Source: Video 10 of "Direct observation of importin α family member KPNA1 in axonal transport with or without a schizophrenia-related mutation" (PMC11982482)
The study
The authors film fluorescently tagged importins in axons of cultured mouse dorsal root ganglion (DRG) neurons, and compare normal KPNA1 with E448X, a truncating mutation found in a patient with schizophrenia.

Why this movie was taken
It compares two constructs, each co-expressed with p150glued, a subunit of dynactin (partner of the motor dynein). Two separate dual-colour confocal recordings of live axons are stacked, each channel in greyscale. Upper pair: EGFP-p150glued above mCherry-KPNA1 E448X. Lower pair: EGFP-p150glued above mCherry-KPNA1 E448X-NES, the same mutant with a short nuclear export sequence added. (The supplement's text calls the KPNA1 tag EGFP; the frame labels say mCherry.) White lines in the E448X panel are drawn annotation, presumably the axon outline. Clocks are min:sec and differ: both start at 00:00, but the final frame reads 03:19 (upper) and 01:15 (lower). The methods give 3 frames/s. Scale bars 10 µm. Which end faces the cell body is not stated.

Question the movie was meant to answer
How are the two KPNA1 constructs distributed in the axon, do they move, and how does any signal relate to p150glued?

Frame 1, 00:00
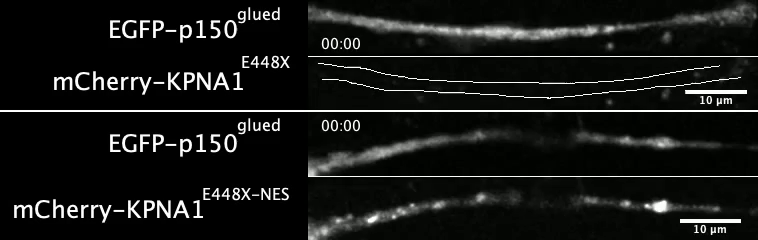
Each axon here is a microtubule-based transport line in a DRG neuron. Dynein, working with dynactin (p150glued is a subunit), carries cargo toward the cell body, while kinesins run the other way. KPNA1 is an importin α: it binds proteins bearing nuclear localization signals, and with importin β takes them into the nucleus. In other work, importins in axons link such cargo to dynein, so that distal signals can reach the nucleus [PMC2718615]. Importin α normally returns to the cytoplasm with the exporter CAS [PMC7891619], which is thought to need its C-terminal region. E448X lacks that end, so the mutant is probably trapped in the nucleus; the added NES should let another exporter, CRM1, bring it out.

At the start, p150glued fills the upper axon, whereas E448X is barely there: a few very faint puncta lie between the outlines, with a somewhat brighter one in the thin stretch and grains in the flared end. These could be a small escaped pool or autofluorescence, because bright specks outside the axon recur in the p150glued channel. In the lower axon, E448X-NES is plentiful, as puncta and one intense accumulation in a swelling where p150glued is also enriched. That overlap could mean association, or simply a thicker stretch of axon, though the NES puncta stand out more sharply than p150glued. Both signals fade mid-axon, probably where it leaves focus. One frame cannot show whether the puncta move.

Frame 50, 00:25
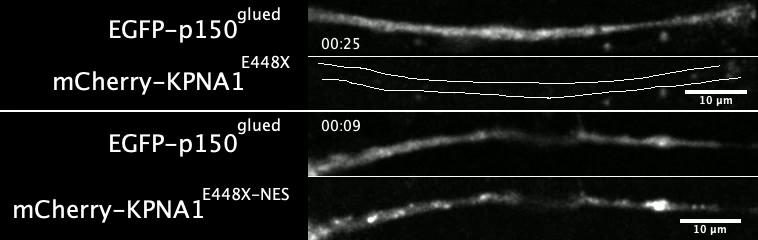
The E448X-NES axon keeps most of its mutant importin in place over these 9 s, so the added NES has given the protein an axonal pool, but not one that is visibly sweeping along as a whole. The intense accumulation in the swelling and the brightest punctum in the thicker stretch hold position. At about 1 µm/s, typical of dynein cargo in other work, either would have travelled several micrometres, so these are probably paused, anchored or clustered material. Smaller clusters are less fixed. One elongated punctum in the thicker stretch separates into two between about 00:03 and 00:08, which end nearly 3 µm apart, and a faint bead in the thin stretch beyond the swelling shifts about 2 µm outward. A faint side process beside the dim stretch becomes clearer with both proteins, probably through a slight focus shift, which fits the out-of-focus reading.

In the other axon, p150glued stays abundant, and one grain shifts about 2 µm toward the flared end between 00:09 and 00:20. E448X remains very faint, but its weak puncta recur inside the outlines from frame to frame, so they are persistent axonal objects. One creeps about 3 µm away from the flared end by 00:25, at roughly 0.1 µm/s, while debris outside shifts less than 1 µm. That is much slower than usual motor runs.

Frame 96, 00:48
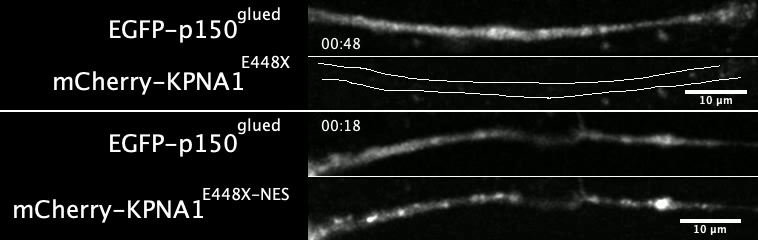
The E448X-NES axon now shows directed transport within a mostly anchored pool. One of the two puncta that separated in the thicker stretch starts back at about 00:09, meets its neighbour near 00:10-00:11, and a punctum runs on toward the bend, stopping just short of the bright bend punctum by 00:17. It covers nearly 7 µm in 8 s, about 0.8 µm/s and all one way, which fits microtubule motors better than diffusion, although identity through the meeting is inferred. No p150glued spot accompanies it. At the bend, material separates from the bright punctum and settles about 2 µm closer to the swelling by 00:16.

The accumulation stays in its swelling, but its shoulder on the side-process side shrinks after about 00:12, leaving a rounder mass. Material may be shuffling within the cluster or leaving it, although a small focus change could also reshape it. Beside the swelling, a blurred patch resolves into smaller puncta. In the swelling, p150glued stays broader and more even than the mutant importin, and its brightest spot dims by about a fifth without matching loss of the importin mass. Shared enrichment may therefore reflect extra axonal volume rather than one complex.

By 00:48, E448X still shows only faint axonal puncta beside abundant p150glued. One creeps about 2 µm over these 23 s and others stay put, consistent with most of the mutant being held in the nucleus outside this field.

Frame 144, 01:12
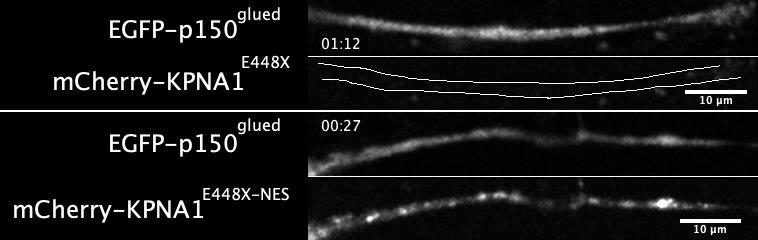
E448X-NES now enters the side process. A punctum appears at the junction at about 00:22, then moves out along the process in a continuous path of about 2 µm, reaching its new place by 00:25, where it stalls until 00:27. A speed near 1 µm/s and an unbroken path fit motor transport better than gradual focusing. p150glued shows no matching spot, so dynactin-linked transport is not established. In the thicker stretch, a small punctum also hops about 2 µm toward the bend between 00:19 and 00:22, then stops. Short runs between long pauses now look like the habit of the mobile fraction, while the brightest puncta stay anchored.

In the swelling, the accumulation now reads as a large mass with a smaller lobe that persists on its far side from the process. It is probably several packed clusters rather than one body. Neighbouring p150glued becomes smoother without following this shape, which weakens the case for tight co-assembly.

E448X keeps its few faint axonal puncta to 01:12. Two meet and appear to pass near 01:00, one still creeping away from the flared end at about 0.1 µm/s; none makes a fast run.

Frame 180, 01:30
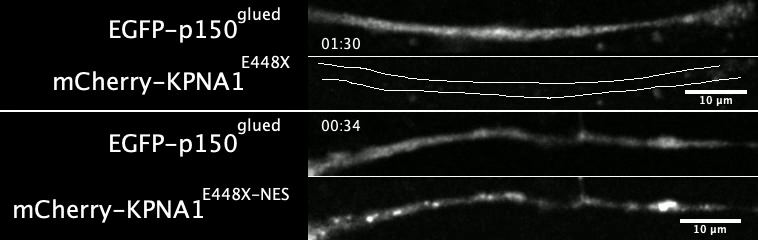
The E448X-NES pool regroups, and one packet appears to be delivered to the swelling. Material leaves the punctum between the process junction and the swelling at about 00:29, moves roughly 4 µm, and reaches the swelling's edge by 00:34, near 0.8 µm/s. Some importin stays behind at the starting point, so the cluster probably shed a carrier. In the swelling itself, the smaller lobe first stands apart from the main mass (about 00:29-00:30), then joins it by 00:31, leaving an arched body that persists to 00:34. This joining precedes the packet's arrival, so clusters already there are probably packing together, although a focus change could also close the gap.

The punctum beside the process junction weakens after 00:30 as material appears nearer the junction. In the side process, the stalled punctum moves outward again at about 00:33. In the thicker stretch, a punctum that had been nearly still sets off away from the swelling at about 00:32, covering some 3 µm by 00:34. p150glued shows no spot travelling with these packets and stays broad and grainy in the swelling without adopting the arch, so dynactin is not visibly regrouping with the mutant importin.

E448X still shows only faint, slowly creeping axonal puncta through 01:30, beside abundant p150glued.

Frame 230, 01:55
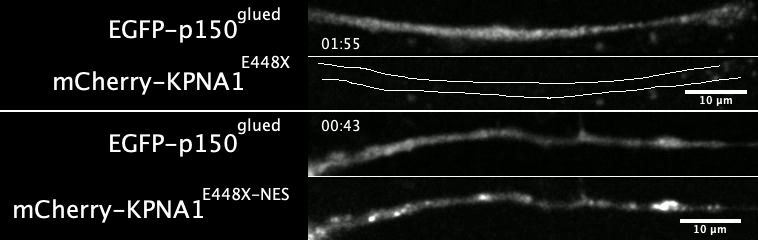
The E448X-NES axon now shows two runs in the same direction, away from the swelling. In the thicker stretch, the punctum already under way meets and passes a stationary one at about 00:36, which stays behind, and reaches a bright punctum by 00:40. Their signals overlap, then a bright spot emerges on the far side by 00:43, so the carrier probably continued or swapped places with material there. It covers about 6 µm in this interval, a little under 1 µm/s. At the bend, a second packet leaves its far end at about 00:36, runs nearly 6 µm in 5 s, about 1.2 µm/s, and joins the bright bend punctum by 00:41. The bright bend cluster is therefore partly built by delivery. Such one-sided runs are too fast for large clusters to diffuse, so motors are likely; without knowing where the cell body lies, dynein or a kinesin could be responsible.

p150glued shows no spot on either run. It does have mobile grains of its own: one runs about 6 µm outward along the thin stretch beyond the swelling by 00:40, without mutant importin. In the other axon, a p150glued grain travels about 6 µm toward the flared end between roughly 01:25 and 01:55.

E448X still shows only faint, slowly creeping axonal puncta by 01:55.

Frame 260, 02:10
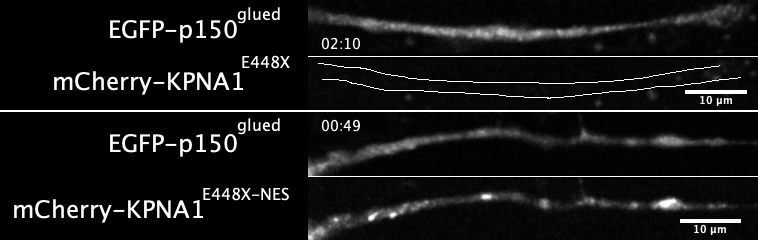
E448X-NES is now carried toward the swelling, opposite to the two runs just before. Mutant importin leaves the far end of the bend and moves along a continuous path into the dim stretch, about 3 µm between 00:43 and 00:46, near 1 µm/s, then stalls short of the process junction through 00:49. Mutant importin brightness at its new place roughly doubles while p150glued there is unchanged, so refocusing does not explain it. Opposing motors sharing the cargo, or separate carriers, could give both directions. In the side process, a punctum leaves the junction and moves outward by nearly 2 µm between 00:44 and 00:46. Beyond the swelling, a bead in the thin stretch moves outward about 2 µm, more slowly.

Between junction and swelling, a stationary E448X-NES punctum coincides with a modest p150glued enrichment. Both have sat there since the start, so a slight axonal thickening could explain the match. The bend cluster, the brightest punctum and the swelling mass stay anchored.

In its own axon, E448X still shows only faint puncta through 02:10, the clearest creeping away from the flared end at below 0.1 µm/s.

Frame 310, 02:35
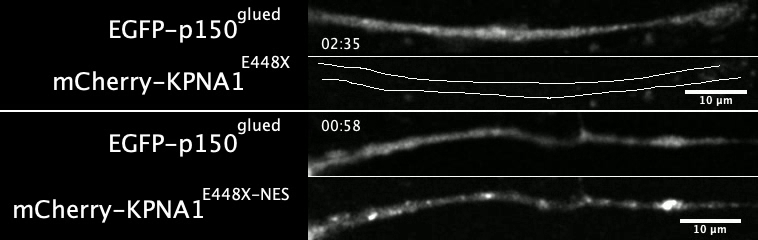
Anchoring of the E448X-NES pool now looks reversible. Of the two bright puncta in the thicker stretch, the one nearer the bend stretches out and dims from about 00:52, breaks into smaller spots by 00:55, and is only a row of faint beads by 00:58. Its neighbour, about 3 µm away, stays intense, which argues against bleaching or a general focus shift. A cluster of mutant importin has probably loosened or shed small packets over several seconds. The "stationary" puncta are therefore better seen as long-lived clusters than as permanently fixed ones.

The bend cluster stays in place and narrows, and it does release a traceable packet: a small punctum leaves it at about 00:54 and moves some 3 µm away from the swelling by 00:58, near 0.7 µm/s. The swelling mass remains and rounds up. p150glued shows no matching loss where the punctum disperses, so dynactin's overall distribution does not depend on this cluster. A p150glued grain also runs about 7 µm from the dim stretch back along the bend between 00:48 and 00:58, at about 0.7 µm/s, with no importin spot on its path. Dynactin and mutant importin can thus move separately.

E448X still shows only faint, slow axonal puncta through 02:35, beside abundant p150glued.

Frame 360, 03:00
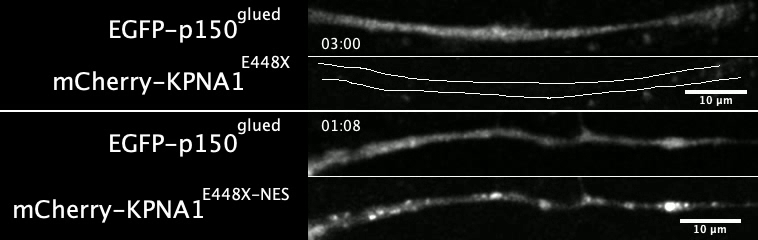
One E448X-NES packet now reverses direction. The small punctum that left the bend cluster stops about 4 µm away, turns at about 01:01-01:02 and heads back, having regained most of that distance by 01:08, near 0.6 µm/s each way. A reversal by a single traced punctum is good evidence that opposing motors can act on the same cargo.

The bend cluster itself creeps about 1 µm toward the swelling between 00:58 and 01:03 and then stops. Beads in the thicker stretch stay put, so the axon is not simply drifting. As it advances, a smaller spot is left behind, separate by 01:03. At about 0.2 µm/s, this is well below the packet runs. It could be motors pulling against a tether, or material redistributing as the cluster splits. The spot left behind sits on a p150glued enrichment that has marked this place throughout, so local thickness could explain the match. A p150glued grain leaves that site away from the swelling from about 01:04, passing the returning importin packet without joining it.

The surviving bright punctum in the thicker stretch keeps its peak but sheds a neighbour, more than 1 µm away by 01:08; the swelling mass persists. E448X shows only faint, slow axonal puncta through 03:00.

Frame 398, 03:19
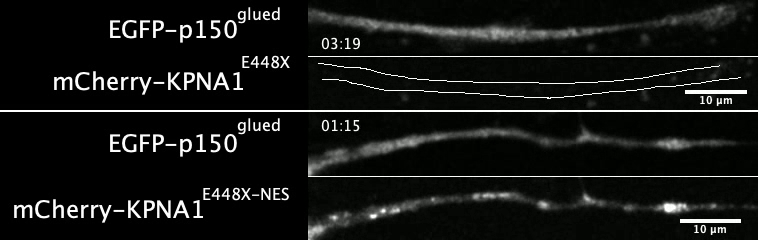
The E448X-NES axon ends with the movie's clearest transport run. A mutant-importin punctum in the thicker stretch barely moves until 01:09, then accelerates toward the bend. It meets a nearly stationary punctum at 01:11, emerges beyond it at 01:12 and reaches the bend cluster's near end by 01:15. It covers about 11 µm in 6 s, near 2 µm/s, in several steps the same way, so microtubule motors almost certainly drive it. One punctum stays at the meeting point, so the two may have passed or swapped roles.

This run opposes those around 00:40, strengthening the case for bidirectional traffic. No p150glued spot follows it. A distinct p150glued grain instead moves the opposite way, over 4 µm from 01:08 to 01:12 at about 1 µm/s, without importin.

The bend cluster flattens into a row, while the swelling mass and the brightest punctum in the thicker stretch persist.

E448X remains very faint to 03:19: its weak puncta persist between the outlines, but none makes a fast run. Adding the NES thus goes with a far brighter axonal pool that is mostly anchored but partly mobile; dynactin coupling remains unproven.

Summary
The DRG axon is a microtubule transport line, and KPNA1 must be outside the nucleus to use it. E448X lacks the C-terminal region, probably needed for CAS export, and it is barely present in its p150glued-filled axon from 00:00 to 03:19: faint puncta, mostly still or creeping at 0.1 µm/s or less. With an added NES, the mutant importin occupies the other axon as bright puncta and an intense mass in a swelling (lower clock, 00:00 to 01:15). Most of this pool holds position, but its clusters are dynamic. Lobes in the swelling join by 00:31, a bright punctum breaks up between 00:52 and 00:58, and the bend cluster creeps about 1 µm between 00:58 and 01:03. A smaller pool runs both ways at about 0.6-2 µm/s: toward the bend at 00:09-00:17, into the swelling's edge by 00:34, away from the swelling at 00:32-00:43 and 00:36-00:41, back toward it by 00:46, and about 11 µm toward the bend at 01:09-01:15. One packet leaves the bend at 00:54, turns near 01:01 and returns. These speeds point to microtubule motors. p150glued is largely continuous, but some of its grains also run, without importin.

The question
The movie answers this partly. Distribution is clear in degree: E448X is far fainter than E448X-NES but not absent. Its puncta recur inside the outlines, though autofluorescence cannot be excluded, since specks outside appear in both channels. Fast runs are seen only for E448X-NES; identity through meetings is inferred. In the study's recording of normal KPNA1, most puncta also hold position, so the NES mutant resembles it. The p150glued relation is unresolved. Both proteins are enriched in the swelling and at a few long-lived spots, but axonal thickness could explain these, and no p150glued spot co-travels with importin. One axon per construct, unseen cell bodies and unknown expression and display levels prevent the movie from proving that nuclear retention causes the difference. If the stated 3 frames/s also held for the upper recording, its speeds would be about three times higher than its clock implies.

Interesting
1. E448X-NES clusters join, loosen and shed or receive packets (00:29-00:41, 00:52-01:08), while p150glued does not follow. They could be exchangeable assemblies, or importin on crowded organelles. Confidence is high that they exchange packets, low on their nature. FRAP and co-labelling with organelle markers would test this.

2. Runs go both ways, one packet reverses, and the fastest reaches about 2 µm/s. The truncated importin may ride carriers that use both dynein and kinesin. Confidence is high for motor transport and for bidirectional movement, low on which motors act. Faster imaging in microfluidic chambers, where the cell-body side is known, plus dynein or kinesin inhibition, would test it.

3. p150glued grains run up to about 7 µm with no importin (00:32-00:40, 00:48-00:58, 01:04-01:12), and importin packets run with no p150glued spot. Most visible traffic of each may be separate, or dynactin on importin carriers may be too sparse to stand out. Confidence is moderate. Single-molecule labelling of endogenous dynactin would test it.

4. Mutant importin enters the side process at 00:22-00:25 and 00:44-00:46 and settles beside its junction after 00:46. Branch points may be sorting or pausing sites. Confidence is low for pausing, since local thickness contributes. Kymographs across many junctions, with a volume marker and a microtubule plus-end marker, would show whether pausing exceeds that in unbranched axon.

